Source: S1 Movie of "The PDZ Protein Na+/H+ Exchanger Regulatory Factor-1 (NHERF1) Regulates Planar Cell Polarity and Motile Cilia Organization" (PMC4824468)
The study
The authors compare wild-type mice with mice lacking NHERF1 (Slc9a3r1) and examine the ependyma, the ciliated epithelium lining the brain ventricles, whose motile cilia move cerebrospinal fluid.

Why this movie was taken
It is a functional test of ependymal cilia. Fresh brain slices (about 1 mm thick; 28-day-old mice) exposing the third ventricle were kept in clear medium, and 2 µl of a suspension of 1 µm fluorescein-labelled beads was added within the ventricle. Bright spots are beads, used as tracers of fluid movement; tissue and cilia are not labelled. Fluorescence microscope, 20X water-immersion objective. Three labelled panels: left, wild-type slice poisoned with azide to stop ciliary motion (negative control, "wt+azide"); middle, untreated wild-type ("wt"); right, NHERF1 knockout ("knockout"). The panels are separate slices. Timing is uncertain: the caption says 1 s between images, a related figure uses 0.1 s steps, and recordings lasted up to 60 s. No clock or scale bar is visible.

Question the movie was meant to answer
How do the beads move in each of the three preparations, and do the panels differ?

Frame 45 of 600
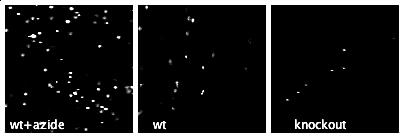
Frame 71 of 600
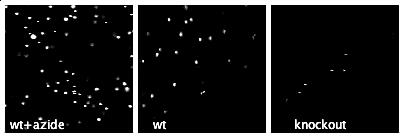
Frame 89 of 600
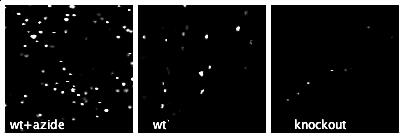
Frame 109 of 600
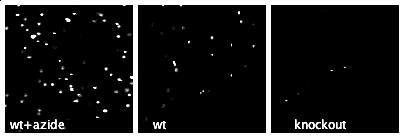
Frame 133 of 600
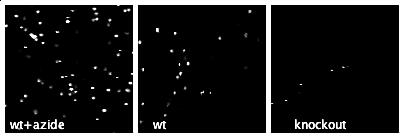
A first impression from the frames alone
Knockout fluid carries brief, fast, same-direction bead transits that enter and leave focus within a few frames. Seen: at many separate times (e.g. 27-30, 111-114, 187-191, 386-390, 551-555, 597-599) a bead crosses right and usually slightly up at about 1-2% of the field width per frame. This is several times the fastest azide beads, and the heading is roughly parallel to the held line. Wild-type beads often stay trackable much longer at similar speeds. Inference: if the flow in this slice crosses the focal plane obliquely, in-plane tracking understates its true speed, and many tracers may be missed because they are visible only briefly. A constant heading over the whole recording argues against diffusion and against a decaying injection jet, but does not show that cilia drive the flow.

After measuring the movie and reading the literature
Knockout fluid streams one way, slowest near wall
In the one mutant brain slice shown, all 21 beads tracked well away from the presumed wall drift the same way, and moving beads are slowest beside that wall, the reverse of the normal slice, so the near-zero speed reported for mutants may describe held beads more than the fluid.

Two tests that would settle the cause cannot be run here: azide on this knockout slice, and z-stacks. There is one knockout slice and no second movie. What follows is about that slice.

Its fluid is moving. Most beads sit along a line that I take to be the ventricle wall and hardly move, but away from it single beads cross for two to five frames. I see this in the raw frames at five of the six cited times; 597-599 shows nothing. All 21 tracks at least 24 px from the line run rightward and 300 frame shuffles give no straight triplet. None of 555 straight azide tracks reaches 1.5 px/frame, whereas left-half knockout transits run 1.6-2.7; a looser rule admits 3 of 611 azide tracks, apparently link jumps. Held beads stay still, so the stage is not drifting.

The "constant heading" needs correcting. Direction is steady over time at each place but turns from upward at left to slightly downward at right (rho -0.88): a curved stream. No decay was detected, though 13 tracks cannot exclude a slow one.

The most telling measurement bears on the drive. In the wild-type slice moving beads are fastest near the wall and slow with distance. In the knockout, 0 of 76 tracks within 12 px of the line are fast, 1 of 10 at 12-24 px, and 14 of 16 beyond. The trend (rho 0.95, 36 moving tracks) survives moving the line, dropping the near-line tracks and correcting for position, and the same filter finds fast near-wall beads in wild type. This is what a stream past a non-pushing wall would look like. That the drive is passive or on another surface is inference. Counting against it, near-line beads may be tethered, and the direction matches wild type, so local tufts outside the focal plane remain possible.

Knockout transits are shorter than wild-type tracks of matched speed (4 vs 9 frames; half-maximum 3 vs 6), but dimmer beads and a clipped display contribute and slower transits show no significant difference. Oblique flow is plausible, not shown.

Azide diffusion favours 0.1 s per frame. Left-half transits would then be about 13-22 um/s, against the paper's 18.2 for wild type and 1.1 for knockout.

The paper already says that some knockout beads moved rapidly; it does not report their shared direction or wall profile. Related mutants show tortuous or chaotic motion, and a nasal-cilia study excluded beads influenced by distant sources. What remains new is a caution: here, near-zero bead speed may describe held beads rather than the fluid.

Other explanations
1) Surviving local ciliary tufts on this wall (the paper's suggestion). For: sparse tufts remain (Fig 2); direction similar to WT. Against: 14 of 16 far tracks are fast but 0 of 76 within 12 px; one smooth field rather than scattered headings. Tufts above or below the focal plane remain possible. 0.25.
2) Cilia on another surface of the same slice. For: speed rises away from this wall. Against: nothing direct; not separable from 3 here. 0.25.
3) Passive flow (evaporation, heating, levelling after bead addition). For: wall-slow profile. Against: median drift in the azide slice is only 0-0.26 px/frame, but that is another slice; no decay detected in 13 tracks, which speaks only against a quickly dying jet. 0.35.
(2 and 3 together make the best explanation, 0.6; the remaining 0.15 is mixed or undetermined.)
4) Stage drift. Excluded: held beads stay put during transits.
5) Linking noise, compression or repeated frames. Shuffle null 0 in 300; no duplicated whole frames. <0.02.
6) Brownian motion. Excluded by 21 of 21 same sign and straightness mostly 0.97 or more.

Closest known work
Nearest: PMC4824468 (source, opened). Same: these beads; reports that some KO beads move rapidly and credits independent tufts. Left as new: the common heading, the wall-slow speed profile, and that fast tracks are away from the line.
PMC10924229 (opened, passages): Kif6 mutant ventricle walls, bead speed 1.67 vs 3.11 and more tortuous. Same: residual motion in a mutant with disoriented cilia. Differs: slower and tortuous; no wall profile seen.
PMC11870595 (opened, passages): nNOS knockout ventricles show chaotic, colliding microflows. Differs: opposite of one smooth stream.
PMC5510807 (opened, passages): beads beside a vertical ciliated edge, same geometry; keeps only beads near the edge, not influenced by the external environment or distant clusters, so it recognises this confound.
PMC7017332 (opened, passages): normal third-ventricle near-wall flows; cilia-free areas generate no flow.
PMC4352254 (opened, passages): NHERF1 knockout ependyma; no bead assay found. PMC7382491 (opened, search terms only): no bead assay seen.
Celsr2/3 work cited by the source was not found by search, so not read.

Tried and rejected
Duplicate or spliced frames (none). Shuffled-frame linking (0 of 300). Decay over time (not significant, n 13). Lifetime as a pure threshold effect (WT median still 7 frames above 60, but one third <=5, so brightness explains part). Profile as an effect of line placement, x position or of near-line held beads (survives all three). Profile as a tracker failure near walls (WT 263 moving tracks within 24 px, medians 3.2-3.8). Rejected from the first report: the 597-599 transit and one constant heading.

